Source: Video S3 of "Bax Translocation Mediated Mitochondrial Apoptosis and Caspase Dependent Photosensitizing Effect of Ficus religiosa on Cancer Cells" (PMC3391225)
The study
The authors treat cultured human breast cancer cells with an acetone extract of Ficus religiosa leaves and test how it affects their survival, their mitochondria and caspase activity, including under repeated exposure to excitation light.

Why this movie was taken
It is the vehicle control. MCF-7 cells stably expressing the caspase sensor ECFP-DEVD-EYFP were stained with TMRM and given DMSO only, no extract, then imaged with the same settings as extract-treated cells. TMRM reports mitochondrial membrane potential. While the sensor is intact, energy passes from ECFP to EYFP; if caspases cut the DEVD linker, ECFP rises and EYFP falls. The single panel merges TMRM, ECFP and EYFP-FRET; colours are not stated, but are presumably red for TMRM, green for EYFP-FRET and blue/cyan for ECFP. CARV confocal imager, one frame every 2 min according to the caption; the file has 108 frames. No clock or scale bar is visible in the first and last frames.

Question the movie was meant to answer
With DMSO only, do the TMRM signal, the sensor colour or the number of cells change during repeated imaging, and if so, how?

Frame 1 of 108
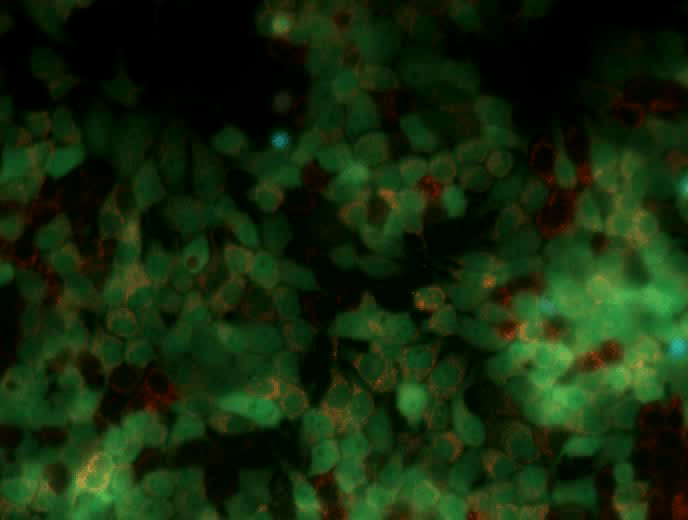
These MCF-7 cells are alive and energised at the start, with caspases off in nearly all of them. They grow as epithelial islands with empty gaps between, and the hazy, brighter patch is probably where cells pile up out of focus. The respiratory chain pumps protons out of the mitochondrial matrix, and the resulting voltage draws in cationic TMRM. Here TMRM forms granular rings and caps around nuclei, as expected for polarised mitochondria.

The sensor fills cytoplasm and nucleus diffusely, and EYFP-FRET dominates over ECFP, so the DEVD linker is largely intact. MCF-7 cells are known to lack functional caspase-3, so cleavage would probably fall mainly to caspase-7. Scattered cells show TMRM with almost no sensor; they have probably lost or silenced the transgene, and can report on mitochondria but not caspases.

A few small, rounded cells are ECFP-dominant. They probably represent the background death of any dense culture, with the sensor already cut, although autofluorescent debris could look similar.

Repeated excitation can itself generate reactive oxygen species, especially with TMRM in mitochondria. The DMSO control therefore asks whether light and solvent alone depolarise mitochondria, activate caspases or remove cells. One frame sets only the baseline.

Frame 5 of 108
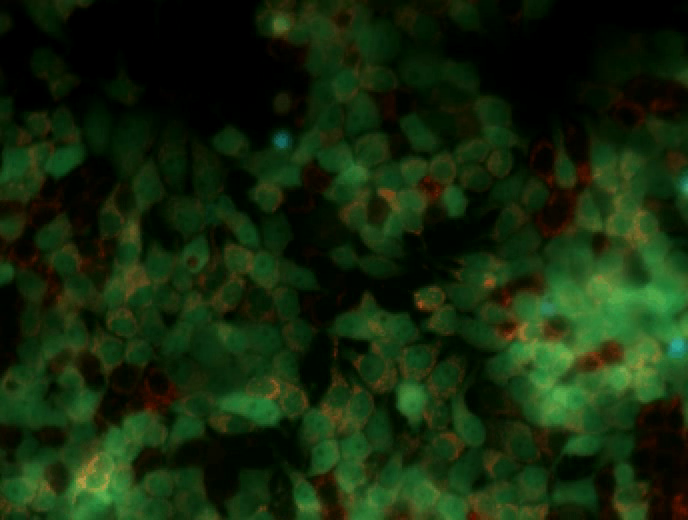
The culture holds steady over these roughly 8 minutes: mitochondria keep their voltage, and no cell visibly starts to cleave the sensor. TMRM stays in granular perinuclear rings, in both sensor-expressing and sensor-poor cells. Because the dye is held only by the potential, a collapse would let it leak out of the matrix within minutes, so proton pumping is probably still keeping pace with leak and ATP synthesis.

EYFP-FRET still dominates in the same cells, and neighbours keep their shapes and contacts, with no new rounding or blebbing. The bright ECFP-dominant bodies gain no company. Two small, very faint ECFP-leaning patches already show at 2 to 4 minutes beside the tip of an elongated cell in the left-hand island. They are near the detection limit and probably belong to a dim cell or fragment that was there before imaging.

In other cell lines, effector caspases typically cut such sensors within minutes to tens of minutes once activated, after a delay that can last hours. The first few exposures therefore cause no immediate damage, but slower phototoxicity remains untested.

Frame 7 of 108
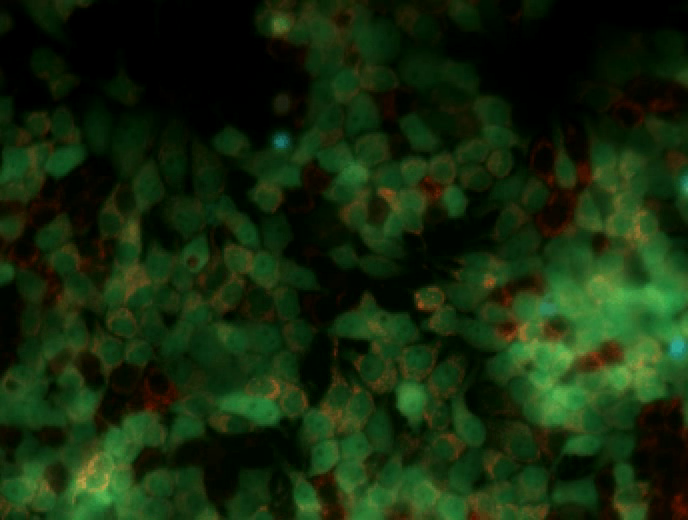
The culture does not visibly change over these 4 minutes. Mitochondria stay polarised and the sensor stays uncut, so about 12 minutes of repeated exposure in DMSO has triggered neither depolarisation nor caspase activity. TMRM keeps its granular perinuclear pattern, including in the small, compact cell with bright mitochondria beside the central gap and in the sensor-poor cells at the edge of the piled-up patch. There is neither a fading of TMRM nor the diffuse flash expected if densely loaded, self-quenched dye were released.

One refinement to the earlier note: steady TMRM shows that the voltage is held, but not how. Respiration is the likely source, although ATP synthase running in reverse can also sustain it for a time.

EYFP-FRET still dominates in the same cells, and the ECFP-dominant bodies remain isolated, with no neighbour joining them. Slow, cumulative photodamage is still untested.

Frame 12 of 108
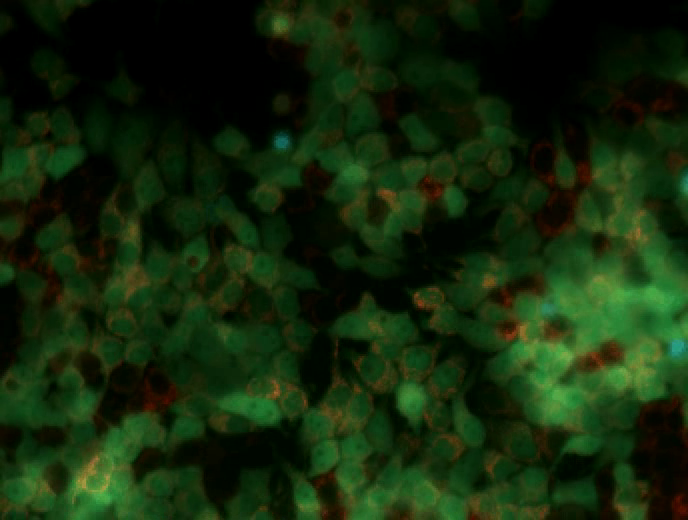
The culture stays in its healthy baseline state over these 10 minutes: after about 22 minutes of repeated exposure in DMSO, no cell visibly loses its mitochondrial voltage, activates caspases or detaches. TMRM remains in granular perinuclear rings, including in the sensor-poor cells around the piled-up patch. The compact cell beside the central gap shifts its outline and mitochondrial ring slightly but keeps its TMRM, so this is probably ordinary motility rather than the start of death.

TMRM, EYFP-FRET and ECFP all dim together after about 16 minutes, by roughly 4 to 9%. Caspase cleavage would raise ECFP cell by cell, and bleaching of the EYFP acceptor would also unquench ECFP, so neither fits. A small change in excitation or detection is the better explanation, and it means a few per cent in any one signal cannot be read as biology. Marked EYFP bleaching would be a concern later because it could mimic cleavage, though probably in all exposed cells together. The isolated ECFP-dominant bodies still gain no company.

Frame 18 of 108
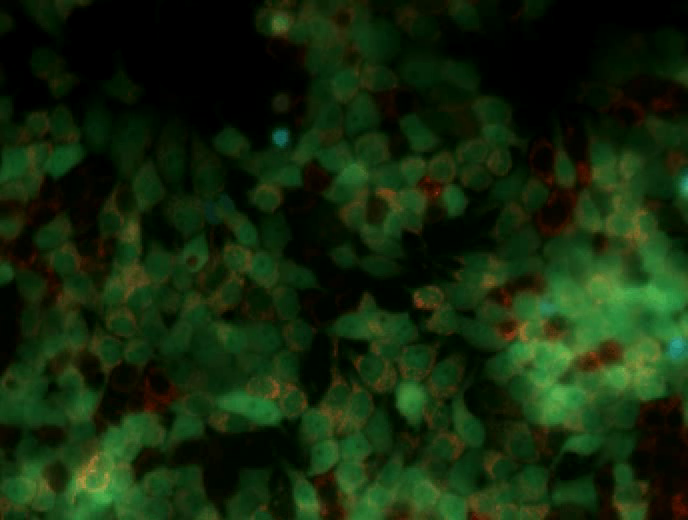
The culture stays polarised and largely caspase-inactive through about 34 minutes of repeated exposure in DMSO. The two small ECFP-leaning patches beside the tip of an elongated cell in the left-hand island look clearer now, but they were already faintly present at 2 to 4 minutes and at 20 minutes. They are therefore not the start of caspase cleavage in this interval. A dim cell or dead fragment partly hidden by its brighter neighbour would look like this; a cell that cut its sensor before imaging is also possible. Their on-off appearance lies within what file compression does to so weak a signal. No loss of TMRM can be assigned to them.

Elsewhere mitochondria hold TMRM in granular rings, EYFP-FRET still dominates, and neighbours show no shared ECFP shift. General acceptor bleaching and widespread phototoxicity are not evident. The compact cell beside the central gap keeps reshaping but stays polarised. The ECFP-dominant body near the upper gap shifts slightly, as a loosely attached dead cell might.

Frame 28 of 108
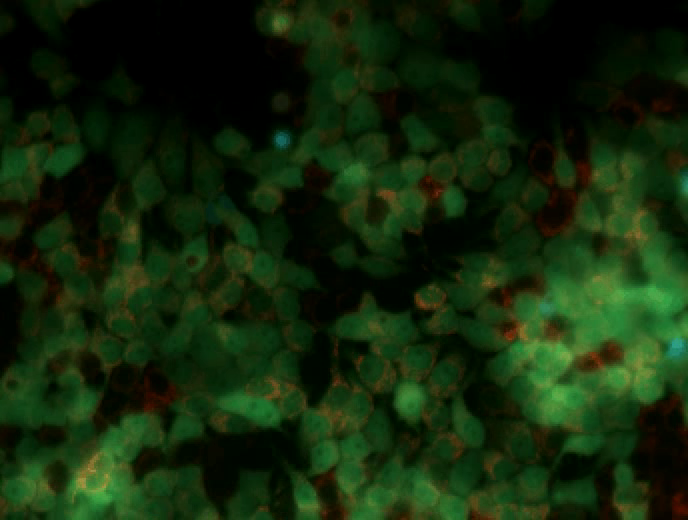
The culture keeps its mitochondria charged and its caspases off through about 54 minutes of repeated exposure in DMSO. Granular TMRM rings persist in both sensor-expressing and sensor-poor cells, EYFP-FRET still dominates, and no cell clearly rounds up and detaches. The sensor-poor cells at the edge of the piled-up patch matter here, because their mitochondria stay polarised without EYFP-FRET obscuring TMRM.

The two small ECFP-leaning patches in the left-hand island remain dim 20 minutes on, and no neighbouring cell brightens in ECFP. An active effector caspase would probably have driven a stronger ECFP rise by now, so a pre-existing dim cell or fragment still fits better than advancing cleavage.

The compact cell beside the central gap becomes more rounded but keeps its bright TMRM ring and sensor balance, so ordinary shape change remains likelier than apoptosis.

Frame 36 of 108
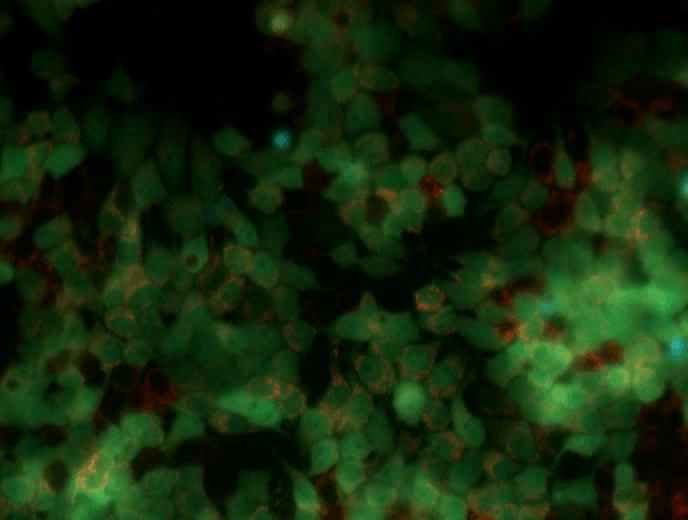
The culture stays energised and largely caspase-inactive through about 70 minutes of repeated exposure in DMSO. TMRM still marks granular rings, including in the sensor-poor cells and in the upper central island, with no measurable loss over these 16 minutes, so most mitochondria visibly keep their potential.

The visible change is local motility. The cell below the compact cell beside the central gap closes the notch between them from about 60 minutes, and sensor-filled cytoplasm, from this cell or one sliding in beside it, now occupies it. The compact cell itself contracts a little and rounds, with its brightest mitochondria gathered on one side. It still holds TMRM and shows no ECFP shift, so it has not visibly committed to apoptosis; crowding by the advancing neighbour could explain its shape, though early stress cannot be excluded.

The faint ECFP-leaning patches in the left-hand island persist without clearly strengthening or recruiting neighbours. That further favours an old fragment or dim cell over progressing cleavage. EYFP-FRET dominates elsewhere, and no cell clearly detaches, so any cumulative light damage remains below what these reporters reveal.

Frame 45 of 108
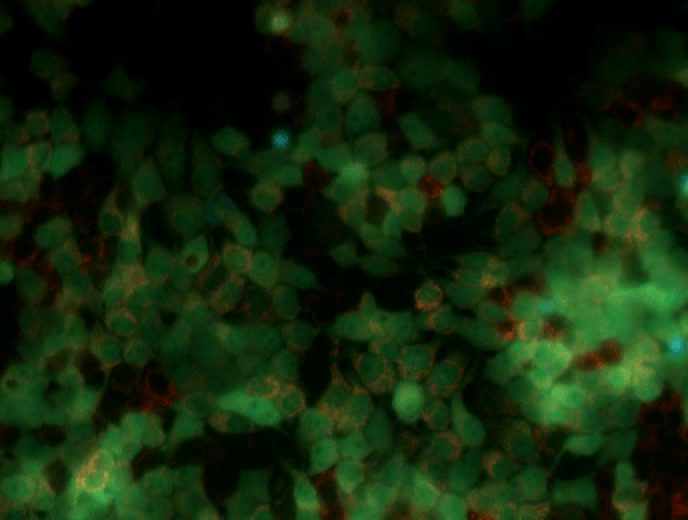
The culture remains energised with its caspases largely off through about 88 minutes of repeated exposure in DMSO. The compact cell beside the central gap keeps a bright, granular TMRM ring and, from about 80 minutes, pushes a blunt, sensor-filled process out into the free space. A cell extending itself while its mitochondria stay charged is probably moving or spreading, which weakens the early-stress reading. The neighbour that closed the notch below it stays in place.

The sensor-poor cells around the piled-up patch also retain TMRM. Cells within the patch shift only slightly, and its ECFP-leaning body gains no company, so crowding there is not visibly spreading death. The two faint patches in the left-hand island likewise do not progress.

The bright cell in the lower central island becomes rounder: the tapered foot that made it pear-shaped earlier has faded through the past hour and is now almost gone, without an ECFP rise. A dark, nucleolus-like spot still shows inside it, so it is probably an interphase cell drawing in a trailing edge rather than one in mitosis; rounding alone does not show apoptosis.

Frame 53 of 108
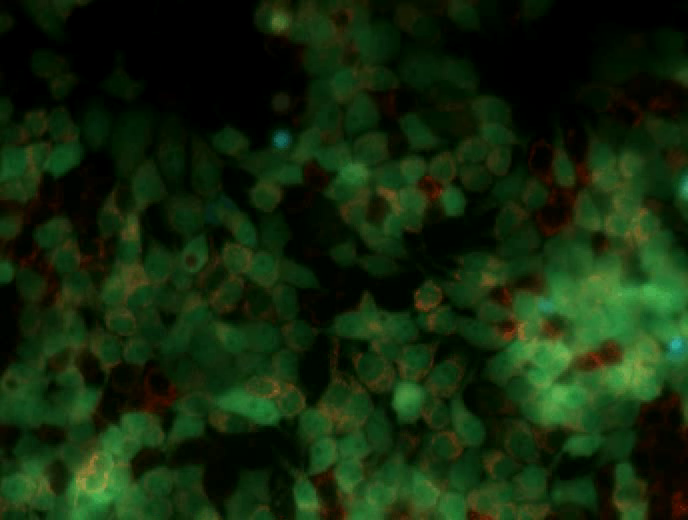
The culture remains in the same state through about 104 minutes of repeated exposure in DMSO: mitochondria stay charged, caspases stay largely off, and no cell visibly detaches. TMRM is still granular in the sensor-poor cells around the piled-up patch, where its mean signal does not change over these 16 minutes, and in the compact cell beside the central gap. That cell keeps the blunt process it pushed into the gap, so its reshaping continues with its voltage intact.

The bright cell in the lower central island has now lost its tapered foot and neither divides nor shifts toward ECFP. It was pear-shaped for the first hour, so its rounding came gradually and is not that of a cell caught in mitosis from the start; withdrawal of an edge, perhaps with the cell resting on its neighbours, is likelier. The ECFP-dominant bodies still gain no company, so there is no sign of caspase activation spreading or accumulating with light dose.

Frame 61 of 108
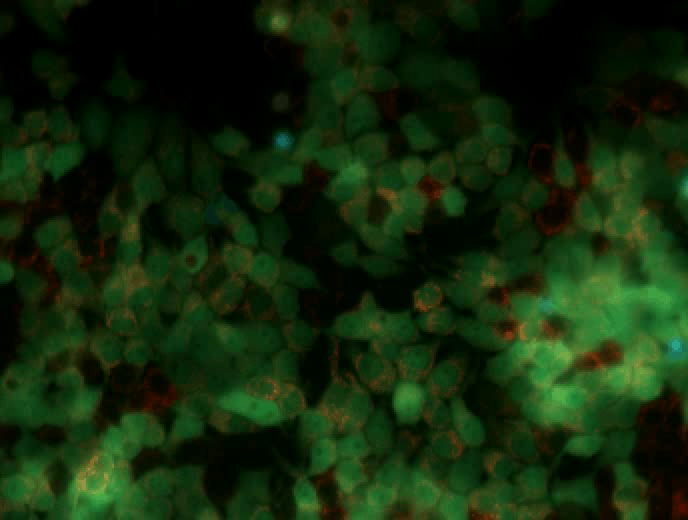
The culture stays polarised and largely caspase-inactive at about 120 minutes of repeated exposure in DMSO, with no cell visibly detaching. TMRM granules remain distinct in the compact cell beside the central gap, in its neighbours and in the sensor-poor cells around the piled-up patch, and their mean signal is level over these 16 minutes. The slightly crisper look of this one frame comes from how the movie file stores it, so it shows neither a rise in voltage nor a change of focus.

The two faint ECFP-leaning patches in the left-hand island recruit no neighbour and show no lasting rise, so a pre-existing dim cell or dead fragment still fits better than advancing cleavage. The rounded cell in the lower central island neither divides nor shifts toward ECFP. Two hours of light and solvent have therefore produced no visible spread of death, although slower damage remains possible.

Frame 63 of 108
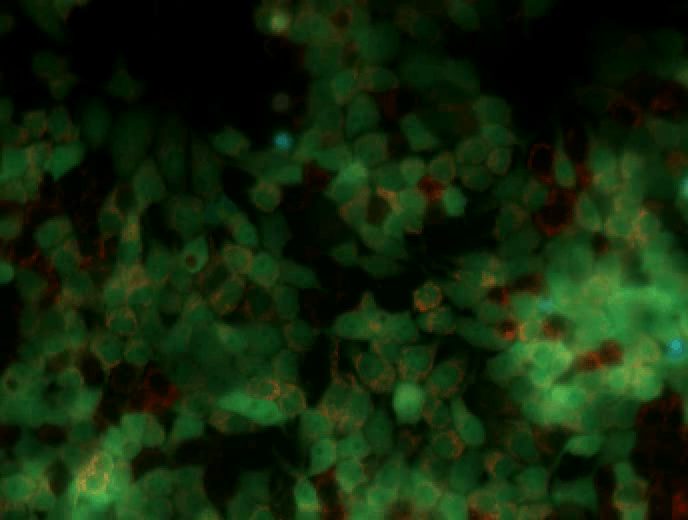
The culture does not visibly change over these 4 minutes: at about 124 minutes of repeated exposure in DMSO, mitochondria hold their voltage and EYFP-FRET still dominates. TMRM stays granular in the compact cell beside the central gap and in the sensor-poor cells around the piled-up patch, and no cell visibly rounds up or detaches. All three fluorophores dim together by about 3 to 4%, which neither depolarisation nor cleavage would produce.

The two faint ECFP-leaning patches in the left-hand island look dimmer again, but they are so weak that compression switches their colour on and off between frames. Their flicker therefore says nothing about the sensor, for or against cleavage; what counts is that they show no sustained rise. The brighter ECFP-dominant bodies in and near the piled-up patch stay isolated, with no sign that their neighbours are joining them.

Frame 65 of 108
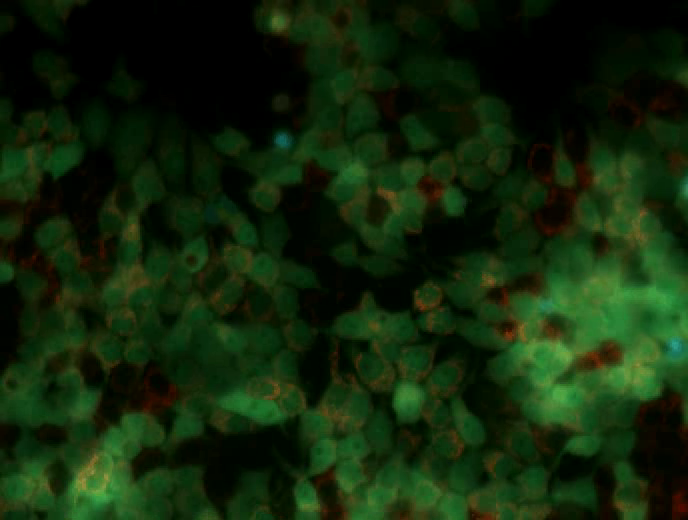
The cells do not visibly change over these 4 minutes. At about 128 minutes of repeated exposure in DMSO, mitochondria still hold TMRM, EYFP-FRET still dominates, and no cell rounds up, blebs or detaches. The two sensor-poor cells wedged side by side in the piled-up patch keep their granular TMRM and their position among sensor-bright neighbours, so even in the most crowded region the visible mitochondria stay charged.

TMRM falls by about 4% across the field, but EYFP-FRET and ECFP fall with it, by about 3% and 6%. Depolarisation would spare the sensor, and cleavage would raise ECFP, so a small drop in excitation or detection is the better explanation. The ECFP-dominant body at the far edge of the patch shifts only marginally, and the cells touching it keep their sensor balance.

This rules out a broad collapse of voltage, but not a small drop: a merged, uncalibrated signal would probably not resolve a few millivolts, so mild light stress below the threshold for caspase activation could go unseen.

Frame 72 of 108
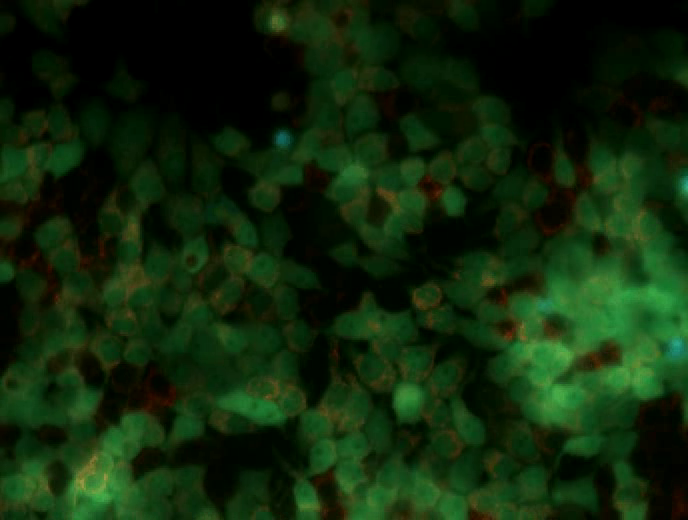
The TMRM signal drops abruptly at about 142 minutes, but the pattern does not fit failing mitochondria. The drop comes within the last 2 minutes and is graded smoothly across the field: almost nothing on the side of the left-hand island, rising to about a quarter or more at the far side of the piled-up patch. It ignores cell and island boundaries. The sensor-poor pair in the patch loses roughly a fifth, while EYFP-FRET and ECFP in the same places stay level.

A focus shift would blur the sensor as well, and its detail does not soften. Light-driven depolarisation should strike mitochondria or cells individually rather than follow a straight gradient. Uneven or incomplete excitation of TMRM in this one exposure therefore explains it best, and mitochondrial voltage cannot be read from this frame.

Caspases give no matching signal: EYFP-FRET still dominates, and no cell rounds up or detaches. An ECFP-rich body at the outer margin of the piled-up patch looks brighter since about 130 minutes, in EYFP-FRET as well as ECFP. It is only partly in view, so movement into the field or focus is likelier than new cleavage.

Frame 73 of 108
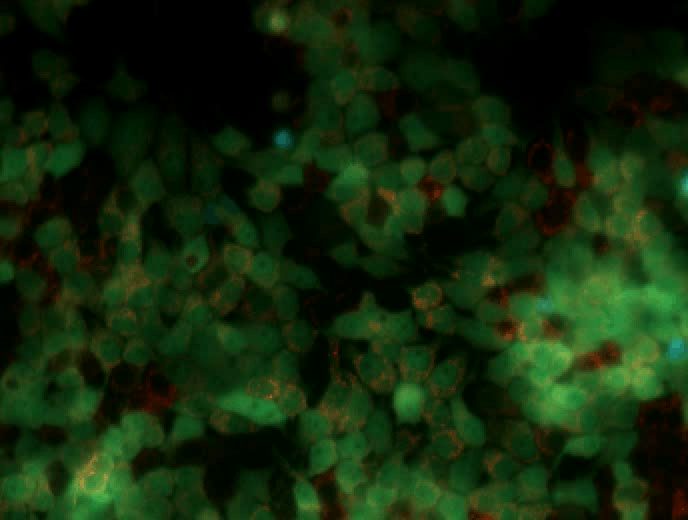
The mitochondria still hold their voltage at about 144 minutes in DMSO: within one 2-minute interval, TMRM returns to its previous level everywhere, including in the compact cell beside the central gap and the sensor-poor pair in the piled-up patch. The recovery is greatest where the loss was greatest, so the smooth gradient across the field simply disappears. That settles the doubt left at 142 minutes in favour of one unevenly lit TMRM exposure. Illuminating TMRM can make mitochondria lose and regain voltage, but in muscle cells this occurs in local domains (PMC4244163), and separate islands would hardly do so together along a gradient.

EYFP-FRET still dominates, and no cell rounds up or detaches. The faint patches in the left-hand island are again visible, without a sustained ECFP rise. The ECFP-rich body at the outer margin of the piled-up patch neither clearly brightens further nor gains company, so new cleavage there remains unsupported.

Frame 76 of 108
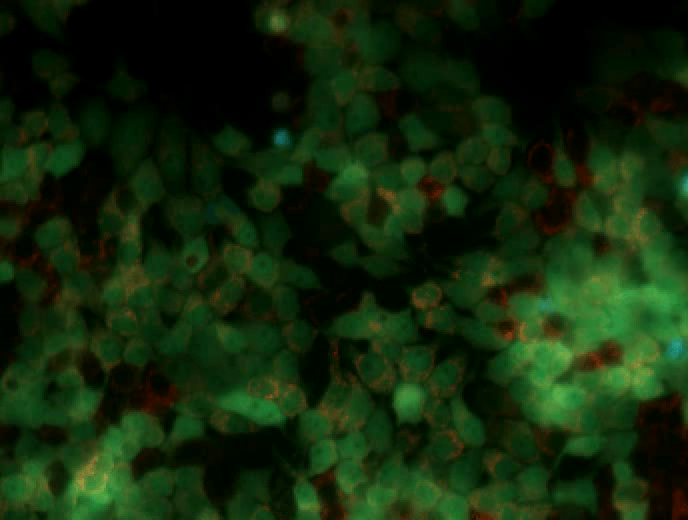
The culture does not visibly change over these 6 minutes: at about 150 minutes of repeated exposure in DMSO, mitochondria hold their voltage and caspases stay largely off. The return of TMRM seen at 144 minutes lasts, both in the compact cell beside the central gap and in the sensor-poor pair in the piled-up patch. This supports a single badly lit exposure at 142 minutes over the first sign of failing mitochondria, which would probably have weakened again under continued light.

The ECFP-dominant body near the upper gap shifts slightly against its still neighbours, as a loosely attached dead cell would, while those neighbours keep their EYFP-FRET balance. The faint patches in the left-hand island show no lasting change. No cell visibly rounds up or detaches, so cell loss is still not building up with light dose.

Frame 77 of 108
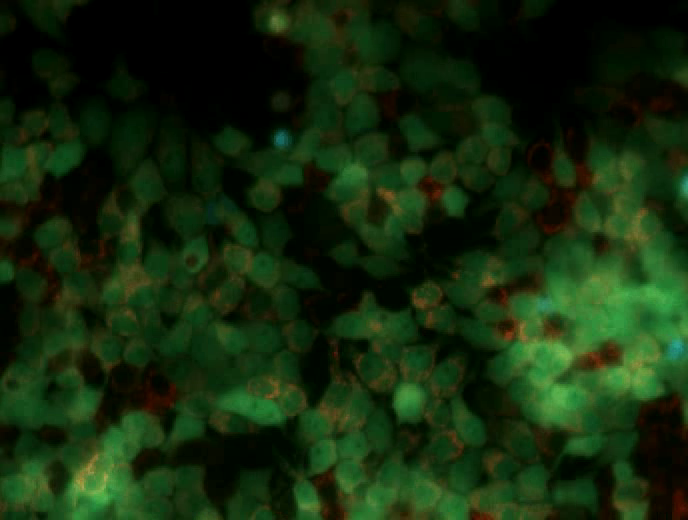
The cells do not visibly change over these 2 minutes: at about 152 minutes of repeated exposure in DMSO, mitochondria hold their voltage and caspases stay largely off. TMRM remains granular in the compact cell beside the central gap and in the sensor-poor pair within the piled-up patch.

TMRM, EYFP-FRET and ECFP all step up together across the whole field, by about 9%, 5% and 14%. Cleavage would raise ECFP while lowering EYFP-FRET, and hyperpolarisation would raise TMRM alone, so this simultaneous step reflects brighter excitation or detection rather than the cells. The ECFP-dominant bodies within the patch and at its far edge keep their size and place, and the cells touching them still favour EYFP-FRET. If those bodies are dead cells, their death is not visibly setting off caspases next door. No cell rounds up or detaches.

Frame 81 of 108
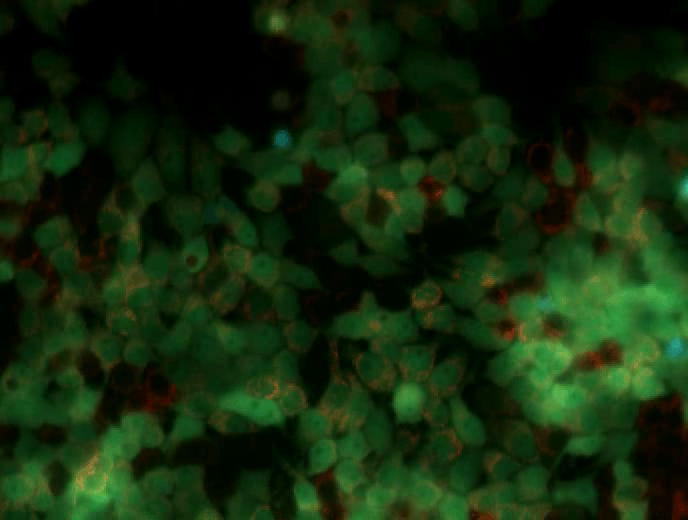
The culture does not visibly change over these 8 minutes: at about 160 minutes of repeated exposure in DMSO, mitochondria hold their voltage and caspases stay largely off. TMRM still marks distinct granules in the compact cell beside the central gap, whose mitochondrial ring rearranges slightly without fading, as ordinary organelle movement would produce. The sensor-poor pair in the piled-up patch also stays charged, and the islands keep their positions, so nothing here suggests collective migration or detachment.

Within that patch, sensor-bright cells shift their outlines a little, but EYFP-FRET still dominates and no ECFP rise accompanies the change. Crowded cells probably jostle slowly over one another here, although focus contributes. No cell visibly rounds up or detaches. The brief TMRM loss at 142 minutes has had no visible sequel for some 18 minutes, which further argues against it having been early mitochondrial failure.

